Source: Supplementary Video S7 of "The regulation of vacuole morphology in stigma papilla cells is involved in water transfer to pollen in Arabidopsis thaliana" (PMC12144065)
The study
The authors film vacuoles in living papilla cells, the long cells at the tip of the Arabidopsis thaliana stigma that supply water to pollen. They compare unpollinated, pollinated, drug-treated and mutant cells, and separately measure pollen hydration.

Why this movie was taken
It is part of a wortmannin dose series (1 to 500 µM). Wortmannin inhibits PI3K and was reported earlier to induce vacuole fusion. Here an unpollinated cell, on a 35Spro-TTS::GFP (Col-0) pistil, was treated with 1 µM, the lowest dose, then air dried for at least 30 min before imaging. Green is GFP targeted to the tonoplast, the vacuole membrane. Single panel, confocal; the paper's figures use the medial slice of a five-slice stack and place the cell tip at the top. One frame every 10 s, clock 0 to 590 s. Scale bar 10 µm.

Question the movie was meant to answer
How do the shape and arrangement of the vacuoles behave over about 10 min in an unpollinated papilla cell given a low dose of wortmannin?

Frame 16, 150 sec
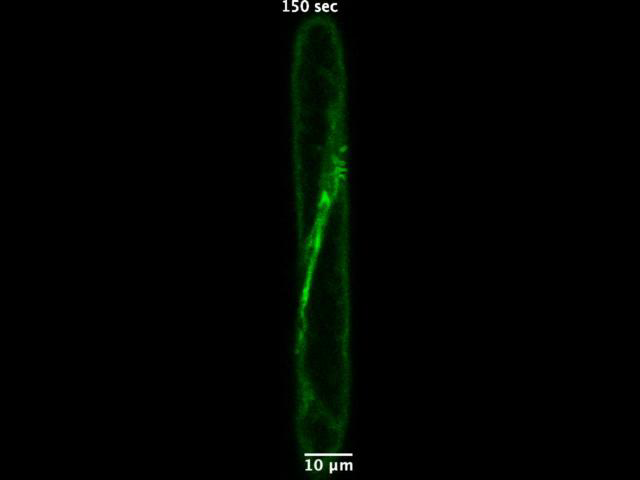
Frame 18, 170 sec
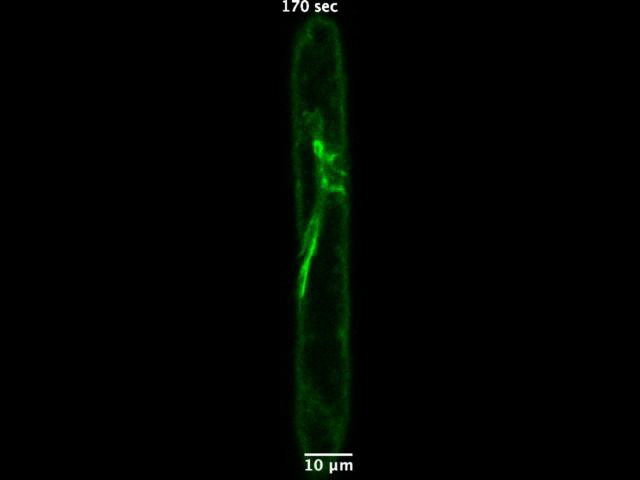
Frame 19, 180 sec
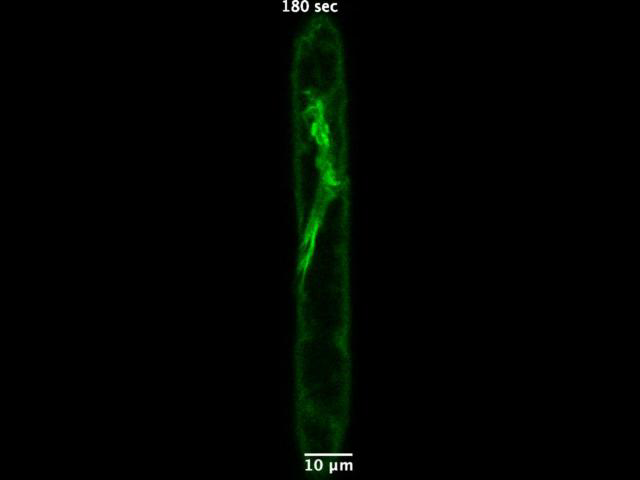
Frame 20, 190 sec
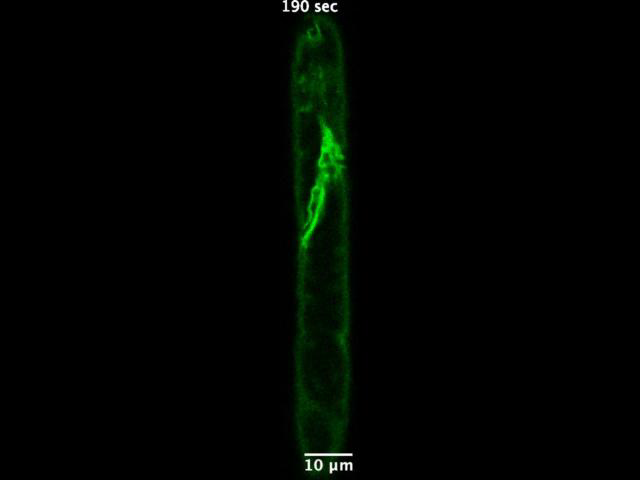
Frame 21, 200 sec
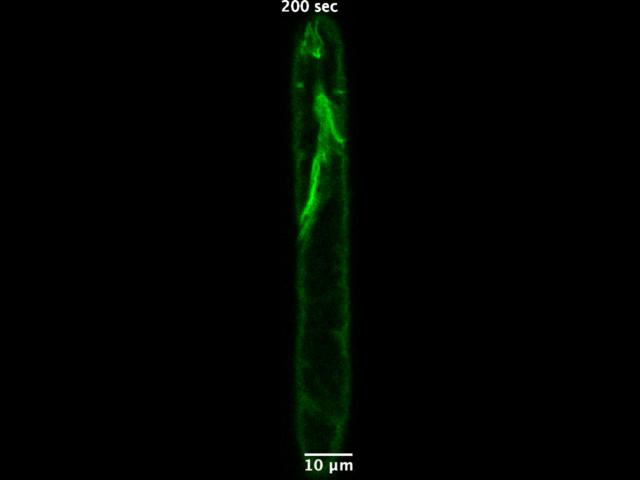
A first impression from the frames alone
The folded tonoplast strand withdraws tipward as one body, slowly and steadily, for more than a minute. Seen: the strand's lower foot moves tipward in almost every frame from about 150 to 240 s. It covers roughly 20 µm between 160 and 210 s, about 0.4 µm/s, and leaves a long, nearly unfolded lumen behind. The upper end meanwhile advances, retreats and crumples. Known: cytoplasmic streaming in plant cells often reaches micrometres per second and runs both ways. Inference: passive drag by fast streaming would be expected to give erratic motion of the foot. A slow one-way retraction fits better with the foot unzipping along the cortex, the strand contracting, or an out-of-plane body such as the nucleus towing it. The notes attribute the whole shift to streaming.

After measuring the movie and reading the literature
Lower end of vacuole partition slides steadily tipward
In one stigma hair cell, the lower end of a bright, slanting membrane partition slid toward the cell tip at about 0.45 micrometres per second for 90 seconds, while the partition shortened and changed shape instead of moving as one piece; slower drifts were tracked in one untreated and one mock-treated cell.

The cause of this movement cannot be tested here: the files hold one plane and one colour, with no actin label, inhibitor or z-stack. What follows is one event in one cell.

A stigma papilla cell is filled by large vacuoles that keep dividing and merging. In this cell, given the lowest wortmannin dose, a bright folded membrane runs obliquely across the imaged slice. The first reader saw its lower foot withdraw toward the tip.

That motion is real. The foot moved tipward in 9 of 9 steps between 150 and 240 s, 38 µm in total at 0.45 µm/s, and a straight line fits well (R2 0.99). Single steps still ranged from 0.15 to 0.81 µm/s, and in the wider window only 14 of 18 steps were tipward. The side outline hardly moved and the tip stayed put by eye.

The title goes too far in saying "as one body". While the foot advanced 37 µm, the upper end gained about 13 µm with reversals, the bright span shrank from 31 to 10 µm, and in-plane signal rose and then fell threefold. From 300 s a bright lower edge travelled back by 25-33 µm, so the whole movie is bidirectional.

The same event appears in 0 of 5 other movies opened. Slower drift was tracked in 2 of 5: an untreated cell (tipward, 9 µm, 0.05 µm/s) and a mock cell (basal, 16-25 µm, 0.14-0.21 µm/s). Borders shift by eye at 10 µM; none travels by eye at 500 µM. Whether the dose matters is untested.

Ordinary actomyosin-driven movement of a folded partition is the simplest reading. The paper shows actin bundles along a similar border in another cell and thinks actin the likely cause. Pattern just above the foot shifted tipward in 7 of 7 frame pairs, but matches were moderate and did not follow the foot frame by frame, and a cruder version gave mixed directions. The reader's inference that slow one-way motion speaks against streaming is weak: frames are 10 s apart, and a large membrane mass may move more slowly than organelles. A tilted sheet cutting the slice, or contraction, remains possible. Towing has no visible body behind it.

The source prints this cell in Fig. 4b, where the displacement is visible between 2 and 5 min; it counts borders and does not track them. Strands and sheets are already described as mobile, with actomyosin as the current model. What is left is a speed measurement for one familiar kind of movement.

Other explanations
1. A tilted or rotating 3D sheet cutting the fixed slice, about 20%. For: one plane only; in-plane signal falls threefold from frame 20 to 25. Against: template shifts near the foot are tipward in 7 of 7 pairs. Not excluded.
2. Active contraction or unzipping along the cortex, about 15%. For: span shrinks from 31 to 10 µm; signal per µm stays similar or higher (4,100 at frame 17, 6,700 at frame 20, 4,900 at frame 25). Against contraction alone: total signal is not conserved. Against unzipping of a fixed strand: the upper end and near-foot pattern also move, though that pattern test is weak.
3. Towing by the nucleus or another body, under 5%. No leading body was identified and the upper end reverses while the foot advances; one outside the slice is not excluded.
4. Drift, focus step or splicing, under 2%: outline nearly fixed, change gradual over many frames; axial check by eye only.
5. Wortmannin effect: not tested for this motion. Slower drift exists without drug (2 tracked cells) and the paper finds constriction counts at 1 µM equal to mock (n = 5), but no other 1 µM cell is available.

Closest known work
Nearest: PMC12144065 (source, opened): same cell and border in Fig. 4b, actin along similar borders, changing constrictions. Left as new: only the kinetics of one foot track.
PMC4411111 (opened, passages): calls transvacuolar strands, sheets and bulbs highly mobile, states the actomyosin model, and notes that strands may be cross-sections of sheets; no comparable axial track in the passages. It cites Hoffmann and Nebenführ 2004 on strand rearrangement and myosin in BY-2 cells, not opened and possibly closer.
PMC9967756 (opened, passages): review of actin and myosin control of vacuole shape; no papilla kinetics found.
PMC1190192 (opened, passages): the 3D tobacco vacuole is one compartment crossed by strands and large membrane surfaces, which supports the slice caution.
PMC5181587 (opened, passages): wortmannin (33 µM, hours) fuses vacuoles and raises strand number in hypocotyl; different dose and question.
PMC6801981 (abstract opening only): NET4A at constricted tonoplast.

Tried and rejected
Lowest bright pixel at threshold 60 was noisy (it caught outline and base); replaced by a constrained tracker at four thresholds. Template matching including the outline was close to its zero-shift score and gave mixed directions. The version on bright excess passed its synthetic control but matched real frames only moderately. The automatic tip-row drift check failed. Whole-movie brightness centroids in five movies were too mixed to compare; in S6 the centroid drifted tipward too, with general brightening, so it does not measure a border. Literature searches for papilla nucleus motion and strand retraction gave no direct match; the search covers only openly licensed titles and abstracts.

